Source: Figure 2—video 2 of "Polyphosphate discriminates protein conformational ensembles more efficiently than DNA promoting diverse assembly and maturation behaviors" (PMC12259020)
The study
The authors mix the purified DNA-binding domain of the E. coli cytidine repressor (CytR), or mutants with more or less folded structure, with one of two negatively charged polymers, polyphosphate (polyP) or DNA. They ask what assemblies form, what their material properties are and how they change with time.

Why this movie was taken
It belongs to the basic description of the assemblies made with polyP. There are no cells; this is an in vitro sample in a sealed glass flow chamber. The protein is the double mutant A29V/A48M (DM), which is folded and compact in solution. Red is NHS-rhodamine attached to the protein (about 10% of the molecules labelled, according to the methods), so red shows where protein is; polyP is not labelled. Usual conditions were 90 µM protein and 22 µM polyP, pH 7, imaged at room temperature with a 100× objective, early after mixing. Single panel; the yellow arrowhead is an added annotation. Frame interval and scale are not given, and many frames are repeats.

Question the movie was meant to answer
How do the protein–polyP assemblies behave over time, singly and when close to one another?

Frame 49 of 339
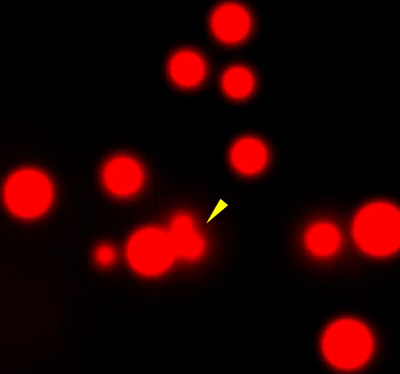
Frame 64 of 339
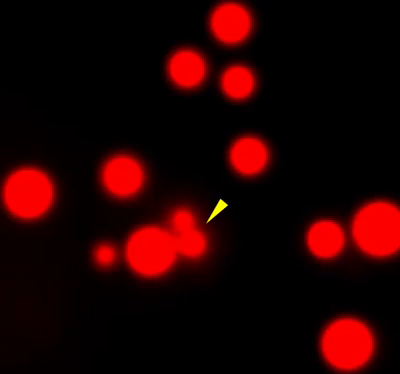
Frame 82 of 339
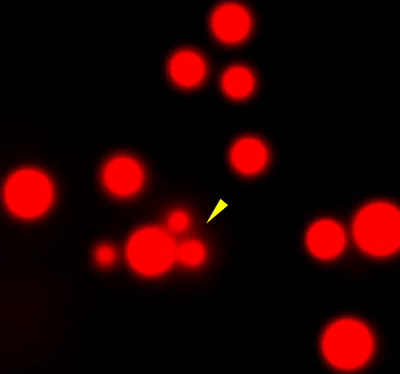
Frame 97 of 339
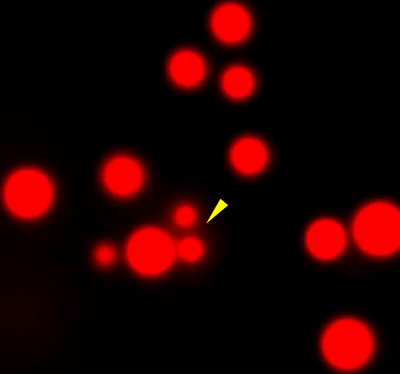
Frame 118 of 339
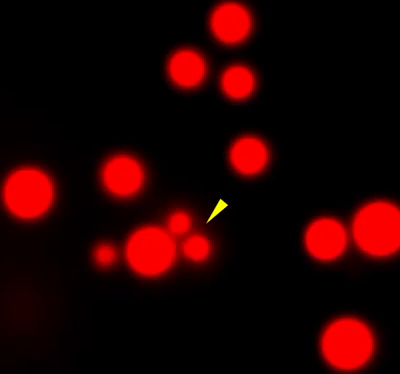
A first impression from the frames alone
Three droplets each sharpen, stop abruptly and then widen at a slowing rate, without visible growth of or loss from neighbours. Seen: the field-edge droplet (stops about frames 49-58), the lower small droplet (about 145-154) and the upper one (about 289-292) go through the same sequence: halo shrinks, outline becomes crisp, wandering ends, width then rises quickly and levels off. The first two widen without joining anything, so widening does not need fusion. Neighbours do not visibly shrink. Established: low-tension liquid condensates can wet and spread on glass. Inference: this is liquid spreading of the protein-polyP phase on the glass, so an apparent diameter increase here should not be read as growth. The levelling-off could give a spreading time, hence a viscosity-to-tension ratio, if the frame interval were known. The background does not mention glass wetting.

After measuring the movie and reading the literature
Floating protein droplets land, stick and seemingly spread
Droplets made of a bacterial protein and polyphosphate drift down, stop abruptly and then widen by 30-60% over seconds, most likely because they flatten on the glass rather than grow.

What is missing comes first: there is no height measurement, no passivated glass and no unsaturated data, so spreading on glass is inferred. What is seen is arrest followed by widening.

In this movie of the folded CytR double mutant with polyphosphate, most droplets already sit still. Three of three tracked floating droplets sharpen, stop and widen: 17.9 to 23.5 px, 12.3 to 18.2 px and 10.7 to 17.0 px. Two of the three do so without joining another droplet; the third fuses in the same picture and is not clean. None of nine attached droplets widens by more than 3%.

The wild-type movie repeats this. Three of three isolated droplets widen 1.40- to 1.42-fold on stopping. Small static wild-type droplets rise by up to 11% at half-maximum while dimming, which is much less but not zero.

Image effects explain only part. Widening starts while blur is still falling, but 62-93% of it in the five unfused droplets follows the blur floor. Blur then creeps up again in two of the mutant droplets, so 'equally sharp' is too strong. A brightness artefact would need a 3- to 4-fold gain. A simulated rigid sphere does not widen on its last approach to focus; a simulated flattening drop does, though by less than observed. Growth would need volumes to at least double, and only in droplets that have just landed. The small left droplet does shrink, but gradually; bleaching is likely, untested.

Liquid spreading on glass is the best explanation, at about 88%. Methods describe piranha-cleaned coverslips and no passivation. The hoped-for viscosity-to-tension ratio fails: curves do not collapse on initial radius, and landing is resolved to one picture. Fig. 2J's stamps give, by eye, 0.4-0.5 s per picture.

The passages, Methods and figures opened do not report spreading. The paper calls these events coalescence and de-coalescence. The early 'fission' may be defocused droplets whose images overlap and then resolve as they settle; this is inference and was not tested separately.

Condensate spreading on glass is known. PMC11480758 reports gradual wetting of glass and uses contact-line motion; PMC11145189 treats spreading as an artefact to block. What is left as new is six landing traces in this system and a caution: apparent size can rise by 30-60% on landing. Whether that affects the paper's size distributions is untested, and the falling wild-type mean speaks against a simple effect.

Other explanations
1. Refocusing or residual settling without shape change (~7%). For: 26-27% of widening in DM, and up to 38% in one WT droplet, occurs while blur is still falling; simulation under-predicts spreading. Against: the rest follows the blur floor; simulated final approach of a rigid sphere keeps radius flat or lowers it.
2. Brightening of a clipped image (~2%). For: saturation; aperture light rises ~1.5-fold in WT after landing. Against: 3- to 4-fold gain needed; attached droplets hold or dim.
3. True growth or transfer from neighbours (~3%). For: the left droplet shrinks (0.815). Against: widening starts at landing and only in landing droplets; at fixed shape it means 2.2- to 4-fold volume within the movie; the left droplet's loss is gradual.
4. Fusion: real for the upper droplet, so it is not clean evidence. Cannot explain the other 2 DM or the 3 isolated WT droplets.
5. Bleaching widening half-maximum widths: at most 6.5-11% in static WT droplets, against 40% in landing ones.

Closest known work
PMC11480758 (opened in passages), nearest: ELF3 condensates on a glass coverslip show coalescence and gradual wetting by epifluorescence, angle 31 degrees, and Tanner-type contact-line speed gives viscosity. Differs: no polyP, AFM-made dry spots; no traces of single droplets landing in the passages read.
PMC11145189 (opened): condensates adhere to and spread on glass; mPEG/BSA is often insufficient; Pluronic F127 prevents it. Names the artefact; other systems.
PMC12661020 (opened): alpha-synuclein condensates sediment and wet glass over hours and mature faster.
PMC11919390 (opened): static contact angles of Ddx4 and optical errors for small droplets.
PMC9718839 (search only): Tanner's law, not biological. PMC13193609 and PMC10954037 (search only): polyP with Hfq.
LEFT AS NEW: only the landing-and-widening traces for CytR-polyP droplets (3 DM, 3 isolated WT) and the warning about this paper's apparent sizes.

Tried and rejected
Edge-droplet segmentation with wrong coordinates returned nothing; replaced by one-sided circle fits. Test of conserved light: not decisive, landing droplets are clipped. Collapse on initial radius: came out against. Constant blur after landing: came out only partly, 5.2 to 6.6 px in the lower droplet and 4.0 to 5.9 in the upper. Flat static WT controls: only partly, up to 11% rise. Simulation: right direction, too small. Power law: fits worse than two exponentials. A lower-right WT droplet drifts throughout: inconclusive. Viscosity from spreading: abandoned.

